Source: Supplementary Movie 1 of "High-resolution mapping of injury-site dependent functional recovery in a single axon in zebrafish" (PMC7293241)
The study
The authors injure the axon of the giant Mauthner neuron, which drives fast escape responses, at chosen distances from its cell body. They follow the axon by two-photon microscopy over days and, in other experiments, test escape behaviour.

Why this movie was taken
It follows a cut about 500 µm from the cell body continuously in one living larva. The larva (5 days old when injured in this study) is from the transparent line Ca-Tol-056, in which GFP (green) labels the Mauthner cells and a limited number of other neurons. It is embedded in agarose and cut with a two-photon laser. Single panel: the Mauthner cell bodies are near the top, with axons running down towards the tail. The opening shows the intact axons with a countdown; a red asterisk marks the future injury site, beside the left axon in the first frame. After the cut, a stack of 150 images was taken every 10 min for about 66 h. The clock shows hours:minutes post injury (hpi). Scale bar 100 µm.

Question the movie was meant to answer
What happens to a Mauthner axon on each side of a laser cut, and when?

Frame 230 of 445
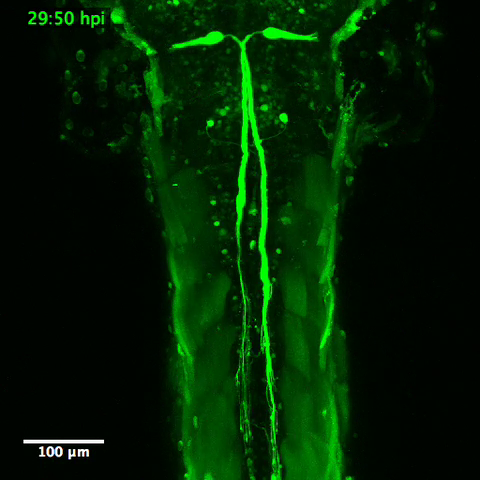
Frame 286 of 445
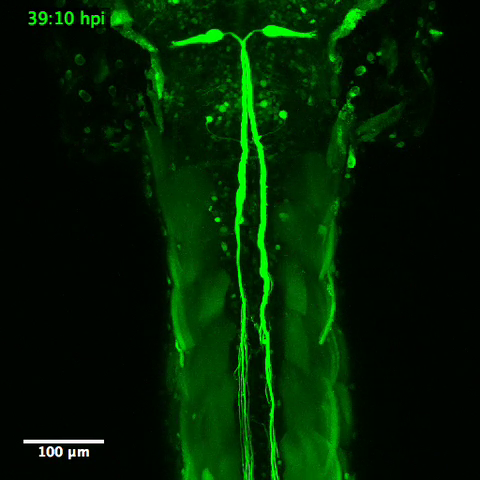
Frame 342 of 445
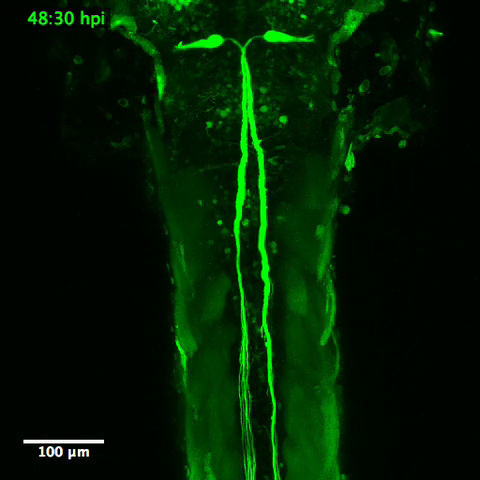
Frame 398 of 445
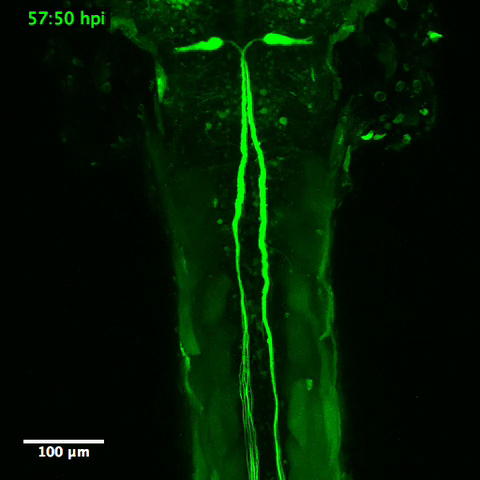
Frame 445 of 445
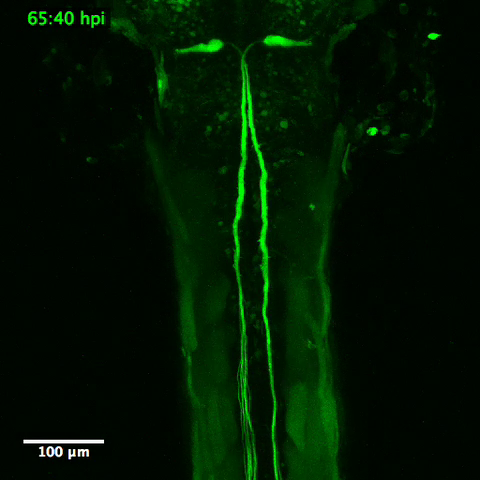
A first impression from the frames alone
Two axons cut at the same level rebuild different architectures: one cable versus several persistent parallel branches. The partner consolidates one smooth cable and prunes its side processes. The marked axon splits into nearly parallel branches from about 23:40 hpi and keeps them to 65:40 hpi with no visible winner. Both axons share the same fish, level and time, so age and temperature cannot explain the difference. Inference: selection of one branch may depend on depth of die-back, stump calibre or local track, and a thin shaft may supply several equal branches without letting one dominate.

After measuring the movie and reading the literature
One cut axon regrows single, its twin many-stranded
In one zebrafish larva, two giant escape-neuron axons cut at the same level both regrew as several sprouts in places, but one became a single cable by about 56 hours while the other, which had died back much farther, still ran as roughly two to three visible parallel strands when filming ended at 66 hours.

A regrowing Mauthner axon must turn a spray of sprouts back into one fast cable. This movie is an accidental paired comparison, one pair in one larva, so it can show a difference but not its cause. The needed tests (many axons, z-stacks, later times) cannot be run here.

The difference is real. Across 27 rows tailward of the cut, at 32 h, 27 left and 17 right rows held several strands; by 56-62 h it was 27 left and 0 right. The detector is not blind to the right side: in the tail-most rows it reads 2.8 strands on both axons at 32-40 h. Right rows tend to clear from head to tail (Spearman 0.63), though loops near rows 285 and 325-340 clear late. On the left no strand gains share, and the second strand rises from 0.59 to about 0.76 of the first.

Some results cut against a clean contrast. The right was already simpler overall at 32 h. Left strands average 2.6-2.7 rather than three to four, and fall to 2.3 in the last 1.7 h. Softer late frames explain part of that fall, so late pruning may be starting. A tight right fascicle below resolution is not excluded.

The first reader's contrast therefore needs correcting: the right was not a cable from the start. It consolidated; the left is slow or stalled, and 66 h is too short to say which. Growth lag at row 400 is only about 2 h, so slow outgrowth is not enough.

What else differs? Both thick-shaft tips sit at row 316 half an hour after the cut. The left then dies back about 98 µm, the right about 12 µm, and the left regrows through a thinner shaft. This fits the reader's die-back or calibre idea. But the left also dimmed sooner and more at the cut, so unequal damage may lie behind everything, and the left fork is parked near the lesion from 32 h, which fits a local effect.

The source paper mentions only that axons 'initially formed multiple sprouts'; all eight figures and both supplementary figures concern length, survival or behaviour. The nearest opened paper reports PHR-dependent correction of misdirected sprouts in laser-cut larval Mauthner axons; goldfish Mauthner axons regrow 1-7 parent branches. What remains new is one timed twin comparison, a single example of a known kind. Counting strands against die-back across the 16 axons of Fig 4, if stacks remain, would test the cause.

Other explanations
1. Local track or lesion effect. For: the left fork is parked near the cut from 32 h, and right loops last longest at about that level. Against: right sprouts crossed the same level and consolidated. Likelihood 0.25 as main cause; not exclusive.

2. Other labelled neurons. For: the line labels other cells. Against: strands advance tailward from the left stump at 23-32 h into a track emptied of GFP and meet its shaft. Likelihood 0.05; untested without z-stacks.

3. Hidden strands or resolution. For: projection, saturation mid-movie, and blur of 0.6-0.8 px does lower left counts (2.69 to 2.14 and 1.70). Against: the same detector reads 2.8 strands on the right at 32-40 h; even after 0.8 px blur it still reads 2.05 there; saturation is 0.1% at frame 445. A right fascicle below resolution remains possible: 0.15. Retraction and fusion of right strands cannot be fully told apart.

4. Unequal laser damage. For: in the first 30 min the left dims earlier and more, and only it carries an asterisk. Against: thick-shaft tips start level at row 316. Likelihood 0.4 as upstream cause; compatible with the best explanation.

5. Delay only: the left would consolidate after 66 h. For: the right took about a day, and left counts dip at the end. Against: no trend in the left from 32 to 62 h, and the growth lag is about 2 h. Likelihood 0.4, included in 'slow or stalled'.

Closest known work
Nearest: PMC6531543 (Bremer 2019; passages opened). Same: laser-cut Mauthner axons of 5-day zebrafish first sprout in many directions (7 of 8), misdirected sprouts are corrected over time in a PHR-dependent way, and caudal branches 40 µm past the cut were counted (twofold more in phr mutants). Differs: one axon per larva; about direction of sprouts, not selection among parallel tailward strands.

PMC8640457 (passages opened). Same: cut adult goldfish Mauthner axons regrow 1-7 parent branches (mean 3.1), and aberrant pathway choices last at least 434 days; it cites branching in urodele, zebrafish and lamprey axons. Differs: crush, adults, fixed endpoints.

PMC5258718 (passages opened): Mauthner laser axotomy and mitochondria; no branch selection in passages read. PMC11507230 (opened): same line, no text match for branch or sprout. PMC6588497 (search abstract only): existing branches of mouse spinal axons.

Left as new: one timed, within-fish example of twin axons diverging between consolidation and persistence.

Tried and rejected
- First strand counts were noisy; replaced by stricter time-averaged counts (17, 38).
- First tip tracer jumped onto sprouts and was not drift-corrected (18); replaced by a thick-shaft tracer (42), which lowers the left die-back from 105 to about 98 µm.
- 'Three to four strands' at the end: narrowed, since row means are 2.6-2.7 at 56-62 h and 2.3 in the last 1.7 h (38).
- 'Both start with equal strand number': narrowed to rows 440-475; over all rows the right was simpler at 32 h (38).
- Strict head-to-tail wave: only a trend, with late loops at rows 285 and 325-340 (27, 38).
- Growth delay alone: about 2 h at row 400 (7).
- Saturation at the end: 0.1% (6).
- Lesion-dimming threshold was unreliable at box edges; only the minima in early frames are used (27).
- Doubled soma at frame 216 is a motion ghost, not used.

